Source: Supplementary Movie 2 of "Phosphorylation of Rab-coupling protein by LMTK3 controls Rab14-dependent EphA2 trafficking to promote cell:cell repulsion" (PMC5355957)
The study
The authors study RCP, a Rab GTPase effector involved in endosomal trafficking of receptors and integrins, and test whether it has a role in how cancer cells behave towards one another, using siRNA knockdown and time-lapse imaging.

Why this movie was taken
It is the RCP-knockdown example, paired with a non-targeting siRNA control (Movie 1), from an assay of encounters between two migrating cells. PC3 cells (human prostate cancer line) were transfected with siRNA against RCP, seeded sparsely on Matrigel-coated glass, serum-starved for 24 h, then given HGF (10 ng/ml) to start migration. Single panel, phase contrast, greyscale, no fluorescent marker. Images were collected every 5 min; the file has 10 frames, with no printed clock or scale bar. It is not stated whether every acquired frame is included, or how long after HGF the clip begins.

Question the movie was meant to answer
How do two RCP-knockdown cells move and behave before, during and after an encounter with each other?

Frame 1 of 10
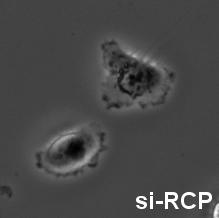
Two PC3 prostate cancer cells are not yet in contact, and both look set to migrate on Matrigel. HGF activates the receptor Met, which drives Rac- and Arp2/3-dependent actin assembly at the cell edge, while adhesions grip the matrix and myosin pulls the rear in. When such cells collide, Eph receptors can bind ephrins on the neighbour and trigger local collapse and repulsion. RCP works with Rab11-family GTPases to recycle receptors and integrins, and may control how EphA2 is trafficked. Knocking it down tests whether the cells need that route to respond to one another.

The upper cell is flat and well spread. Its thin lamella carries dense, probably ruffling folds along the margin facing its neighbour, whereas its opposite side is smooth and taut, with faint strands beyond it that may be retraction fibres. This suggests polarity toward the other cell, though one frame cannot show direction. The lower cell has a thicker, oval body, marked by its strong phase halo, and a narrow ruffled skirt along its far side and around the end nearer its neighbour, so its front is less clear. Cell-free matrix separates them, so knockdown cells can evidently still spread and form ruffle-like edges before contact.

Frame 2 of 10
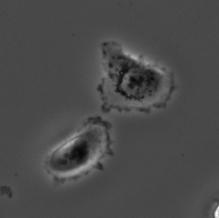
The lower cell has now polarised and is migrating toward its neighbour. Its facing end pushes out a broad lamella with dense ruffles along the rim, and its long axis has swung round toward the other cell. The ruffled edge at its opposite tip has withdrawn, though that end stays broad and a few ruffles linger along its flank, so the rear is not yet fully quiet. This settles the front that was unclear before. The thick cell body has shifted much less than the leading edge, as expected if Rac- and Arp2/3-driven protrusion leads and myosin contraction draws the rest forward.

The upper cell has barely travelled, but its lamella has spread slightly toward the other cell and its ruffles now line the outer rim more continuously. The gap has shrunk to about a quarter of its former width, mainly from the lower cell's side. A narrow strip of matrix still appears to separate the two margins, so any Eph–ephrin contact response has probably not been tested yet. RCP depletion evidently leaves this cell able to polarise and advance; whether it is heading for its neighbour by chance or by guidance cannot be told.

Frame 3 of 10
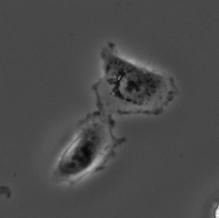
The two cells have now touched: the lower cell's leading lamella has met the near corner of the upper cell's, and neither has visibly pulled back. The dark ruffles that capped both margins have disappeared along this short stretch, leaving a thin, continuous-looking bridge, while free edges on either side keep their ruffles. Protrusion has therefore probably stopped only where the membranes meet, as in the local contact inhibition of ruffling known from other cells. The lamellae may abut or slightly overlap; phase contrast cannot separate these, or show a junction.

The lower cell's thick body and rear have followed its front, so it is still advancing, and it sends out a new side protrusion near the contact. The upper cell's lamella has also advanced toward its neighbour, and its far corner has narrowed. Eph–ephrin binding is now possible, but no collapse is visible. This contact is probably only minutes old, so repulsion could be absent or simply not yet begun.

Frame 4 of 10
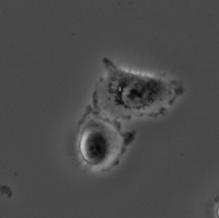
Contact has not driven the cells apart: both have kept moving toward each other, their bodies making their largest approach so far, and their shared border has widened. The lower cell has pulled its rear in strongly, bringing its thick body up behind the front and shortening into a compact, rounded shape. Actomyosin contraction with release of rear adhesions probably did this. EphA2 and EphA4 signalling can also activate RhoA in PC3 cells (PMC4058079), so the rounding could be partly a contact response, but the facing margin has not withdrawn as repulsion would predict.

The upper cell's body and taut rear edge have also shifted toward its neighbour, with fine strands along that edge that are probably retraction fibres.

Small dark folds now dot the border, so the loss of ruffling noted at first touch is incomplete; some membrane may be ruffling or overlapping there. Ruffles remain on the free margins beside the contact, and the lower cell's side protrusion has thickened, perhaps a competing front.

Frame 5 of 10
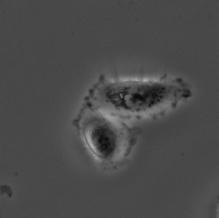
The cells stay together, and the upper cell is now pulling its rear in toward its neighbour, the opposite of what repulsion would predict. Its taut back edge has advanced, its tapered corner has shortened, and straight strands, probably retraction fibres, trail behind. Its neighbour-facing margin has barely moved, so the cell narrows from front to back while its two ends spread sideways. Myosin probably contracts the rear while protrusion persists at the free ends.

Most dark folds along the shared border are no longer visible, and a smooth bright band lies where two thick edges probably press together. This fits local suppression of ruffling, but only weakly: the phase halo between two thick bodies is bright enough to hide thin folds. Ruffles persist outside the contact and line both cells' outer margins almost continuously on one side.

The lower cell's body has shifted toward its side protrusion, which has broadened into a ruffled lamella, strengthening the case for a competing front. It may be starting to turn along its neighbour, but it has not detached.

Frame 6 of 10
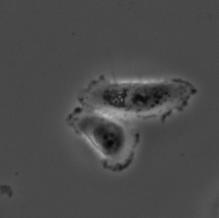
The lower cell is redistributing its protrusion around its free edges while keeping its contact. The competing lamella has spread round to what was the trailing end, which now carries a nearly continuous ruffled rim. A second ruffled lobe pushes out past the other end of the border. Between them, the side facing away from the neighbour has straightened into a taut edge, probably held by contractile actomyosin. Rac-driven actin assembly has probably shifted away from the border, so this could be partial contact-induced repolarisation, but the cell has not withdrawn.

The upper cell likewise spreads from both ends, its far end opening into a ruffled fan, while its taut rear has now nearly stopped advancing.

The shared border looks smooth and longer, although its halo is brighter still and could hide fine ruffles, and a notch now separates the two cells' ruffled margins at its outer end. Protrusion thus appears reduced at contact without separation, so ruffling arrest and repulsion may be separable in these knockdown cells; the control is needed to attribute this to RCP loss.

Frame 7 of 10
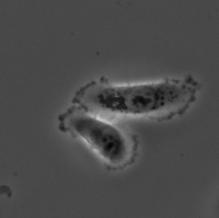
The two cells remain joined, and both are now protruding side by side past the outer end of their border. The lower cell's lobe there has pushed out and its body has stretched in behind it, making the cell longer and narrower. Its opposite lamella has hardly advanced, and its heavy ruffles have thinned to a fine rim. Rac-driven actin assembly has probably shifted between these competing fronts, though both remain. This weakens the idea that the cell was repolarising away from its neighbour.

The upper cell's adjacent lamella has advanced too, and its ruffles nearly close the earlier notch. Dark folds reach a short way into the border there, perhaps where membranes overlap, so ruffling arrest is weaker at this end. Elsewhere the border stays smooth, but the lower cell's flank has drawn in at its inner end. The contact may be sliding or peeling slightly there, without any wholesale collapse or separation.

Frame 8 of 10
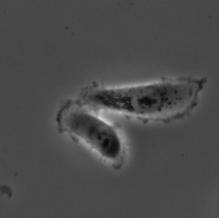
Both cells have settled their competing fronts, and in opposite directions. The upper cell is repolarising away from the contact: its lamella beside the outer end of the border has drawn back and its ruffles have faded, the body there has tapered, and the far ruffled fan has pushed outward with the nucleus following. This is its first clear shift away from its neighbour, and it reverses the advance seen there in the last frame. It could be delayed contact inhibition, or simply its far front winning.

The lower cell has done the reverse. The lamella on its far side has collapsed to a small ruffled tuft, probably as contractile actomyosin took over there, while the lobe at the border's outer end keeps a broad ruffled rim and the body shifts toward it.

The wedge between the cells has opened at its inner end, so peeling there now looks more likely, but they still touch near the outer end. Withdrawal is therefore one-sided and gradual so far, without mutual repulsion.

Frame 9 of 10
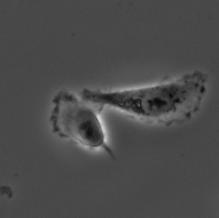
Both cells are now polarised away from each other, and the contact is coming apart. The lower cell has pulled in its rear strongly: the ruffled tuft there is gone, the body is shorter and rounder, and a thin straight tail marks where the old end was, probably still held by an adhesion. Actomyosin contraction probably drove this, while the lobe at the border's outer end became a single broad ruffled front facing away from its neighbour.

The upper cell has drawn the end beside its neighbour into a narrow, ruffle-free tail, while its nucleus has moved further toward the far fan, so that end now works as a rear.

A fine strand spans the gap between them, probably a tether left as the membranes peeled apart. The tail tip still lies against the lower cell's lamella, so complete separation is not shown. The last note's one-sided withdrawal has become two-sided, so delayed repulsion is possible, though the cells could simply be following their existing fronts.

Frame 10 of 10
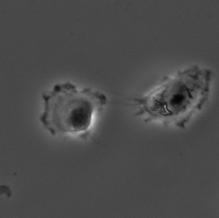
The two cells have now separated, and both bodies have moved apart in the largest such step of the movie. The upper cell's long tail, which lay against its neighbour, has pulled back into a compact body, shortening the cell by about two fifths and leaving faint parallel strands across the gap, probably retraction fibres still stuck to the Matrigel. Its nucleus has jumped toward the far front, yet that ruffled front has advanced only a little. This looks like the recoil of a stretched rear whose adhesions let go, probably under myosin tension, more than faster protrusion.

The lower cell has also drawn in its thin tail and rounded up, and its body has shifted away from the contact by nearly as much. Its outer front has edged forward, but ruffles now extend around to the side facing its neighbour, where a small lobe pushes into the space the tail vacated. Protrusion there has thus resumed once contact was lost, so the cell is not strongly polarised away.

Contact is seen from frame 3 to frame 9, so it lasted 30–40 minutes at the stated interval. These knockdown cells can part, but late and without collapse at first touch. In the paired control clip contact spans only three frames, 10–20 minutes, which fits delayed repulsion, though one pair of each cannot prove that RCP loss is the cause.

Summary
HGF-stimulated PC3 cells migrate by Rac- and Arp2/3-driven protrusion at the front and myosin-driven retraction at the rear, while receptors such as EphA2 can let them respond to neighbours. Times assume all 5-min frames are included, counting frame 1 as 0 min. The RCP-knockdown cells began apart; by 5 min the lower cell had polarised toward its neighbour. Their lamellae touched by 10 min and lost ruffles locally, but neither cell collapsed. From 15 to 20 min both bodies or rears drew toward the contact and the border widened. At 25 min the bodies were closest, and to 30 min protrusion continued around the free edges, including side by side beyond the border. At 35 min the upper cell shifted toward its far front while the lower cell kept its outer front, and the border opened at its inner end. By 40 min the cells were polarised apart, linked by a narrow tail. At 45 min the tail had retracted, leaving strands across the gap, and both bodies had moved sharply apart.

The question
The movie answers this for one pair. Before contact, both cells form ruffled fronts, and the lower one advances on its neighbour (frames 1–2). During contact, visible ruffling falls along most of the shared edge, yet the bodies keep closing for about 15 min after first touch and the cells spread along each other instead of retracting promptly (frames 3–7). They then polarise in opposite directions and part after 30–40 min (frames 8–10). Afterwards the bodies have separated, but the lower cell protrudes partly back toward the gap; with one frame after separation, lasting escape cannot be judged.

The paired control cells (Movie 1) touch in frame 2, are closest in frame 3, form ruffled fronts on their far sides, thin their contact to a narrow bridge by frame 4 and are apart in frame 5, so contact lasts 10–20 min; they then keep moving apart to about frame 8. In PC3 cells EphA2 and EphA4 drive such repulsion through Vav2 and RhoA (PMC4058079). The longer contact therefore fits weakened or delayed repulsion, not its complete loss, but with one pair of each and no EphA2 readout it cannot show that RCP loss caused it.

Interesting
1. Ruffling falls at the contact without prompt retraction (frames 3–6). Sensing contact and repelling may use separate pathways, with RCP needed only for the second. I am fairly sure of the loss at first touch, less so later, when the bright phase halo or overlapping membranes could hide ruffles; the RCP link is a guess. Image Rac and RhoA biosensors with a membrane marker in control, knockdown and rescued pairs.

2. The upper cell's granular organelles stay on the side of the nucleus that becomes the tail while the far front takes over (frames 3–8). Repolarisation may therefore start at the actin edge, before the organelle axis turns. The arrangement is moderately clear; organelle identity is not. Follow Golgi, centrosome and Rab11 markers live.

3. The contact opens progressively, ending with tail recoil and strands across the gap (frames 8–10). The control pair also parts through a narrowed bridge, only sooner, so knockdown may delay the switch to separation more than change its final mechanics. I am moderately sure of the sequence, but not whether the strands are retraction fibres or membrane tethers. Label membrane, integrin and E-cadherin, and compare myosin inhibition with partial microtubule destabilisation: in prostate cancer cells contact inhibition survived loss of contractility, while low nocodazole restored repulsion after EphA2/EphA4 knockdown (PMC4058079).

